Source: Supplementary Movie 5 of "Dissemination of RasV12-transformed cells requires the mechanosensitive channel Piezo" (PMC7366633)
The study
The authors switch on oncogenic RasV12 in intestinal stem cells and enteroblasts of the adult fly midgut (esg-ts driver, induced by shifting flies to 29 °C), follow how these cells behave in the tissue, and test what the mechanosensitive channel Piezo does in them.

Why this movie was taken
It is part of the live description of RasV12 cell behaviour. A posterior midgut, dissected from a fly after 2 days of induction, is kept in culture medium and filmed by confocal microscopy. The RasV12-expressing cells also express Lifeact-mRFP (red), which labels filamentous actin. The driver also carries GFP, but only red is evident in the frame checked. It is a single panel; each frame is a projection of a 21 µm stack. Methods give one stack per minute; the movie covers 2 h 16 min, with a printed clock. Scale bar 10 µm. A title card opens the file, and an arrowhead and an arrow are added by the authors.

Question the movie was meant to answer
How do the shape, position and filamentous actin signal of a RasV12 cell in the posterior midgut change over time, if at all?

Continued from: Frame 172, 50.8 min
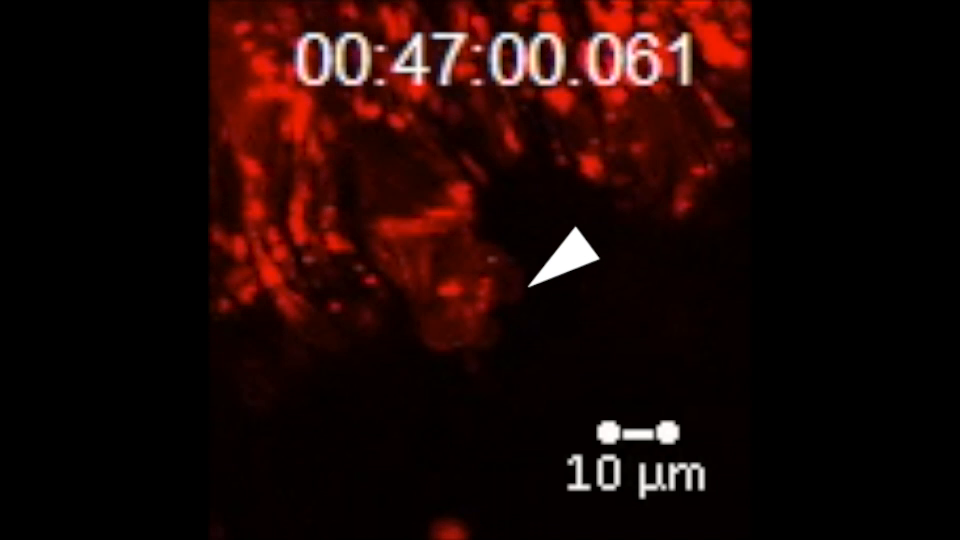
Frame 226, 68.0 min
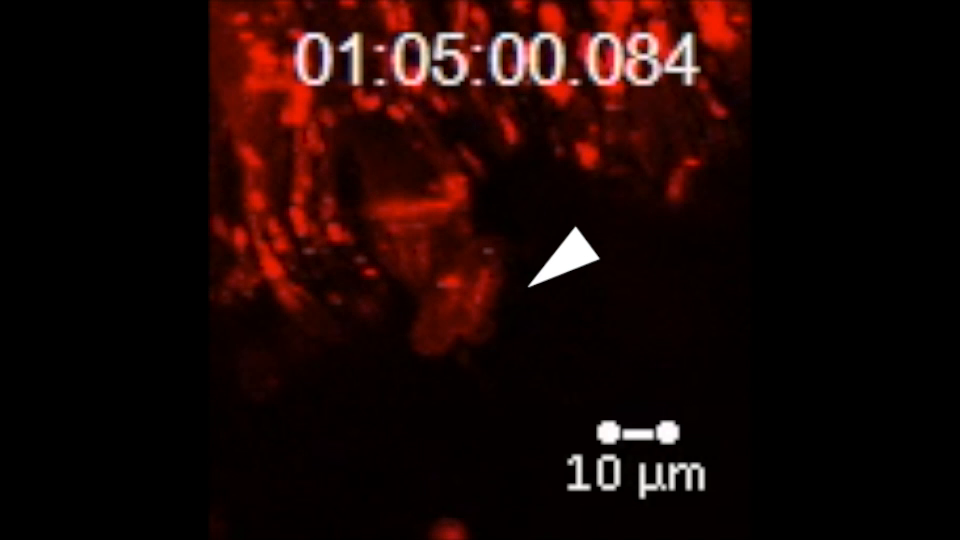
The marked RasV12 tissue now draws in one bulge as a second lobe grows beside it, the strongest bleb-like behaviour so far. By the arrowhead, the bulge is plumpest at 48 to 49 min on the clock, gains a thin Lifeact-mRFP rim by 49 to 51 min, then shrinks until the edge has receded about 3 µm by around 60 min. A rim appearing before most of the retraction fits actin and myosin rebuilding a cortex under detached membrane, though myosin is not labelled here.

At the lower end, a small, dim rounded lobe springs out on the side away from the arrowhead, reaching more than 3 µm within one minute at 50 min. A second step of about 2 µm follows at 55 to 56 min, after which it slowly draws back about 3 µm by 65 min, leaving a two-lobed outline. Its initially dim interior then fills with Lifeact-mRFP, probably from actin recruitment, although tilt or focus could contribute. Sudden growth and slow return, twice in succession, argues for active blebbing.

The band and actin-rich spot shift only about 0.5 to 2 µm, so tissue creep cannot explain these local changes. The fan of actin streaks persists, and nothing has detached: this is surface remodelling, not yet dissemination.

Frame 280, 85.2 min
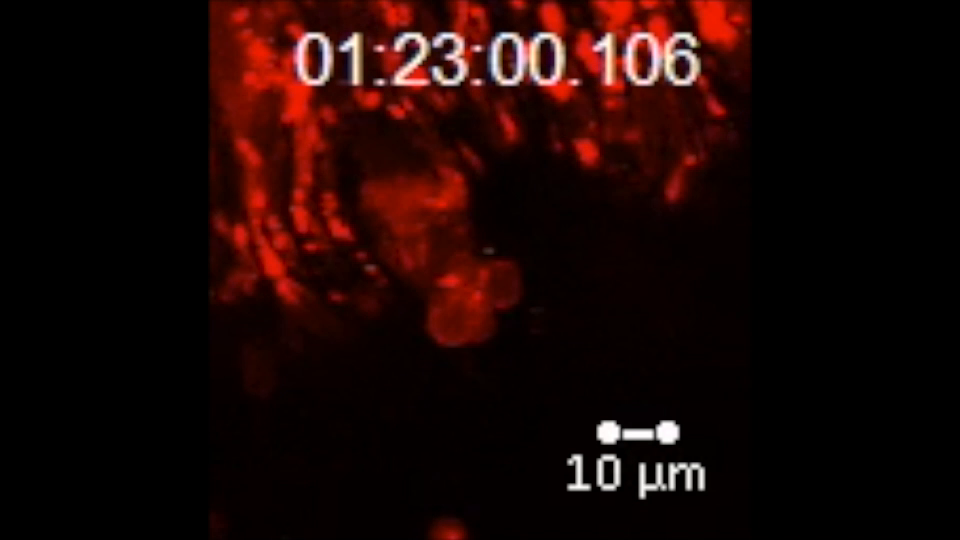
The marked RasV12 tissue now pushes out its clearest bleb-like protrusion. After the earlier bulge receded, a new one appears at nearly the same place within a minute, by 66 min on the clock, at first as a flat extension so poor in Lifeact-mRFP that it barely shows, and it stays that dim until about 74 min. By 77 min it is rounded, about 7 by 8 µm, with a thin actin rim around a dark interior. Its signal then nearly doubles as the outer edge draws back 1 to 2 µm by 83 min. Actin-poor expansion followed by a cortical rim is the sequence expected of a bleb and argues against a lamellipodium; renewed bulging here suggests a locally weak cortex or membrane attachment. At 17 min and still attached, it is long-lived for a bleb.

The lower lobe rounds up too, gaining a clearer rim while its smaller companion shrinks to a shoulder, perhaps through cortical contraction. The actin band meanwhile broadens into a diffuse patch, either because its border relaxes or because it tilts into a more face-on view. Neighbouring RasV12 cells barely move, so these changes are local.

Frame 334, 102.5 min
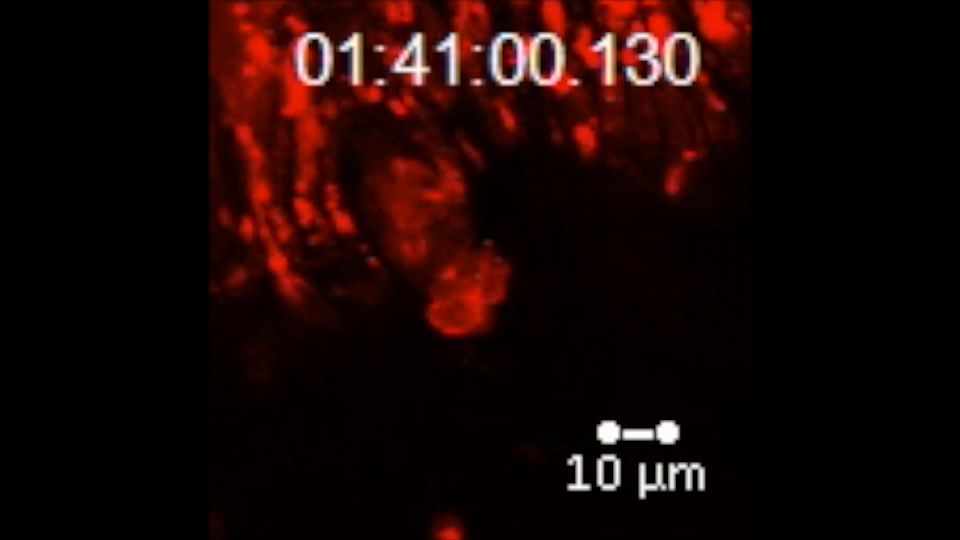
The marked RasV12 tissue now draws its protrusions in and strengthens their actin cortex rather than pushing out new ones. Between 83 and 101 min on the clock, the bleb-like bulge narrows gradually as its outer edge recedes a little over 1 µm, and its Lifeact-mRFP rim becomes more distinct. The lower lobe blurs briefly, then from about 89 min gains a bright rim that closes into a flattened oval around a darker interior. The whole structure brightens while RasV12 cells nearby hold nearly steady, so actin is probably being recruited here, with myosin-driven contraction likely, rather than the tissue simply coming into better focus. The lobe's tip and actin-rich spot both shift about 1 to 1.5 µm toward the tissue, however, so much of that recession is the whole structure moving or tilting.

A punctate actin line persists between lobe and bulge. It could be remaining cortex at a bleb's base, or a border between two cells. At some 35 min, the bulge is far longer-lived than a typical bleb, so a rounded cell or fragment remains possible, although in the authors' close-up of another RasV12 cell a bulge also lasts over an hour.

The broad actin patch above narrows, so its earlier spread was not lasting. Neighbouring cells move only about 1 µm or less, and nothing detaches.

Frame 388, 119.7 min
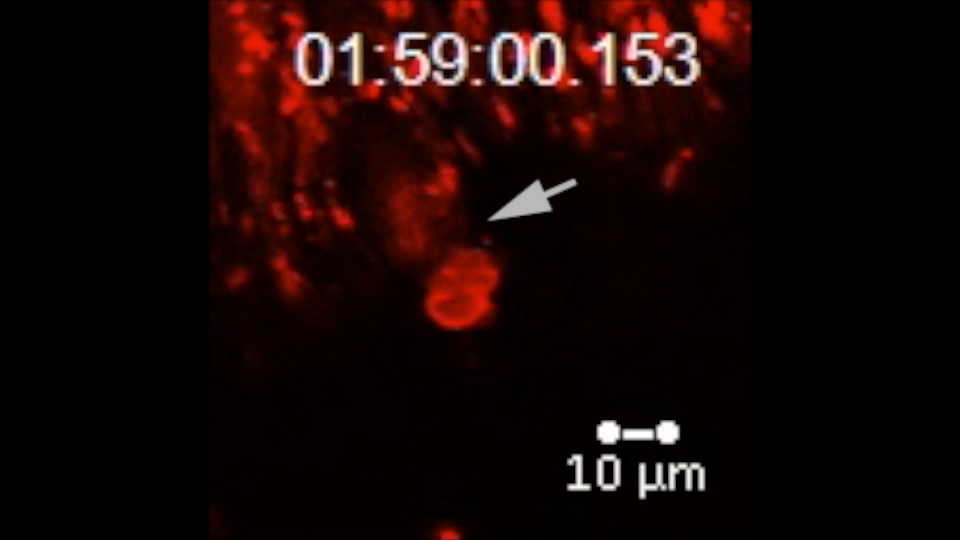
The marked RasV12 structure draws together into one compact, actin-rich body. Over 18 minutes the bulge's outer edge recedes nearly 2 µm and its bumpy outline smooths, until bulge and lower lobe form a two-part body about 12 by 14 µm, with most of the smoothing after 1:53 on the clock. Lifeact-mRFP strengthens in its upper half and lower rim while much of the nearby tissue dims, so actin is probably being gathered locally as the cortex contracts, though a focus shift could contribute. Earlier notes treated these as bulges of a larger cell; they now look more like one rounded cell, or two apposed ones, with the actin line between them as a fold or border.

The diffuse actin patch above fades, leaving this body more distinct from the tissue. The authors' arrow points near that junction. This could be a weakening attachment, but fading signal alone cannot show it: the body has not moved away, and shifts about 1 to 1.5 µm toward the tissue, much as its neighbours do.

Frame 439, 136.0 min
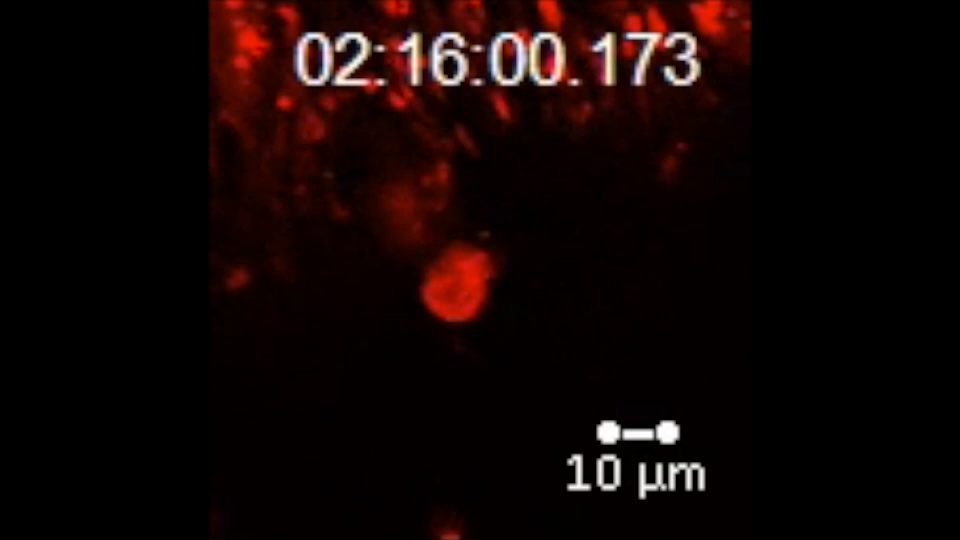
The marked RasV12 body finishes rounding up, merging its two lobes into one compact, actin-rich profile about 12 by 13 µm. The side notch and the actin line between the lobes fade gradually, leaving by 2:13 on the clock a rounded body with a small, dim shoulder where the bulge had been. Lifeact-mRFP now fills much of the formerly dark interior. Cortical contraction taking up excess membrane would do this, as would the body turning so that one lobe overlies the other. The merging favours one cell over two, though it is large for a midgut progenitor; RasV12-driven growth could explain that, as very large labelled cells also occur in the authors' other RasV12 gut.

The body's total Lifeact-mRFP stays nearly constant as its profile shrinks by about an eighth, so its actin is being packed more tightly, not added to. RasV12 cells nearby and at a distance lose up to about half their signal meanwhile. Bleaching should dim the body too, so the neighbours are probably sinking out of the imaged depth, and most of the growing contrast is theirs. The faint bridge to the tissue weakens by about a third, much as the tissue beside it does, so this fading cannot by itself show that the link has broken. The authors' legend says the arrow marks detachment, but the body still shifts about 1 µm toward the tissue rather than away. The movie therefore supports bleb-like remodelling and rounding; movement out of the gut is not shown.

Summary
Oncogenic Ras can remodel adhesion and the actomyosin cortex of gut progenitors. If pressure frees membrane from the cortex, an actin-poor bleb swells, then retracts as actin and myosin rebuild beneath it.

Over the first 25 min or so on the clock, the gut wall moves, swinging outward, reversing at about 0:09 and then creeping on, probably from muscle tone and recoil. It carries RasV12 cells along and stretches an actin-rich band. An isolated patch stays put, arguing against stage drift. The free edge below the band meanwhile puts out dim lobes, possibly from 0:12 and more convincingly from 0:23 and 0:30. From then on two sites bulge repeatedly. Near the arrowhead, bulges spring out at 0:34–0:36, 0:46–0:48 and 1:06; at the lower end, at 0:30, 0:38 and 0:50, with a further step at 0:55. Each reaches about 2 to 4 µm within one to three minutes, and most then draw back over some ten minutes or more. The last one, actin-poor until about 1:14, gains a Lifeact-mRFP rim by 1:17 and slowly draws in. From about 1:41 the lobes draw together, leaving by 2:16 one actin-rich body about 12 by 13 µm. Its link to the tissue fades, but it does not move away.

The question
Largely answered for shape and actin, not for departure. The marked RasV12 structure changes from a dim, lobed edge (0:22) through repeated bulging to a two-lobed outline (1:05) and a rounded body (2:16). Actin is weak in new bulges, then forms rims; this is clearest from 1:06 to 1:23. Quick growth, a later rim and slow return fit blebbing better than a lamellipodium, and two labelled edges elsewhere in the tissue show no such jumps. From 1:23 to about 1:59 the body gains actin signal while its neighbours hold steady or dim; after that its total stays constant as it compacts, and the growing contrast comes mainly from neighbours dimming, probably as they leave the imaged depth. Its position changes mainly with the tissue, and late on it shifts slightly toward the tissue. The authors read the end as detachment; a weakening link is compatible with that, but the bridge fades together with the tissue beside it. Travel away from the gut is not shown, and single-cell identity is only probable.

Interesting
First, bulges recur at nearly the same places and draw back slowly, and the last persists for over 30 min, against one to two minutes for usual bleb retraction (PMC4632591). The cortex or its membrane attachment may be locally weak, or contraction slow. In the authors' close-up of another RasV12 cell a bulge also lasts over an hour, so this may be typical of these cells. Confident of the recurrence, less of the cause; image every few seconds with membrane, myosin and moesin markers, and inhibit myosin.

Second, the clearest bulging comes after the actin band has been stretched and while tissue movement slows, although smaller lobes appear earlier. Strain might trigger blebbing, perhaps through Piezo, but the control gut without RasV12 also deforms in culture, and one sequence cannot separate cause from coincidence. Low confidence; apply controlled stretch, image calcium, and compare Piezo-depleted RasV12 cells.

Third, the final body is large for a progenitor, and rounding with blebbing also occurs in dying cells. It could be an enlarged RasV12 cell, as seen in the authors' wider RasV12 movie, a dying cell or two merged profiles. I am unsure which; use membrane and nuclear labels, a caspase reporter and a viability dye, with wild-type progenitors filmed in the same medium, and follow it for longer to see whether it leaves, as a rounded cell does in the authors' other dissemination movie.

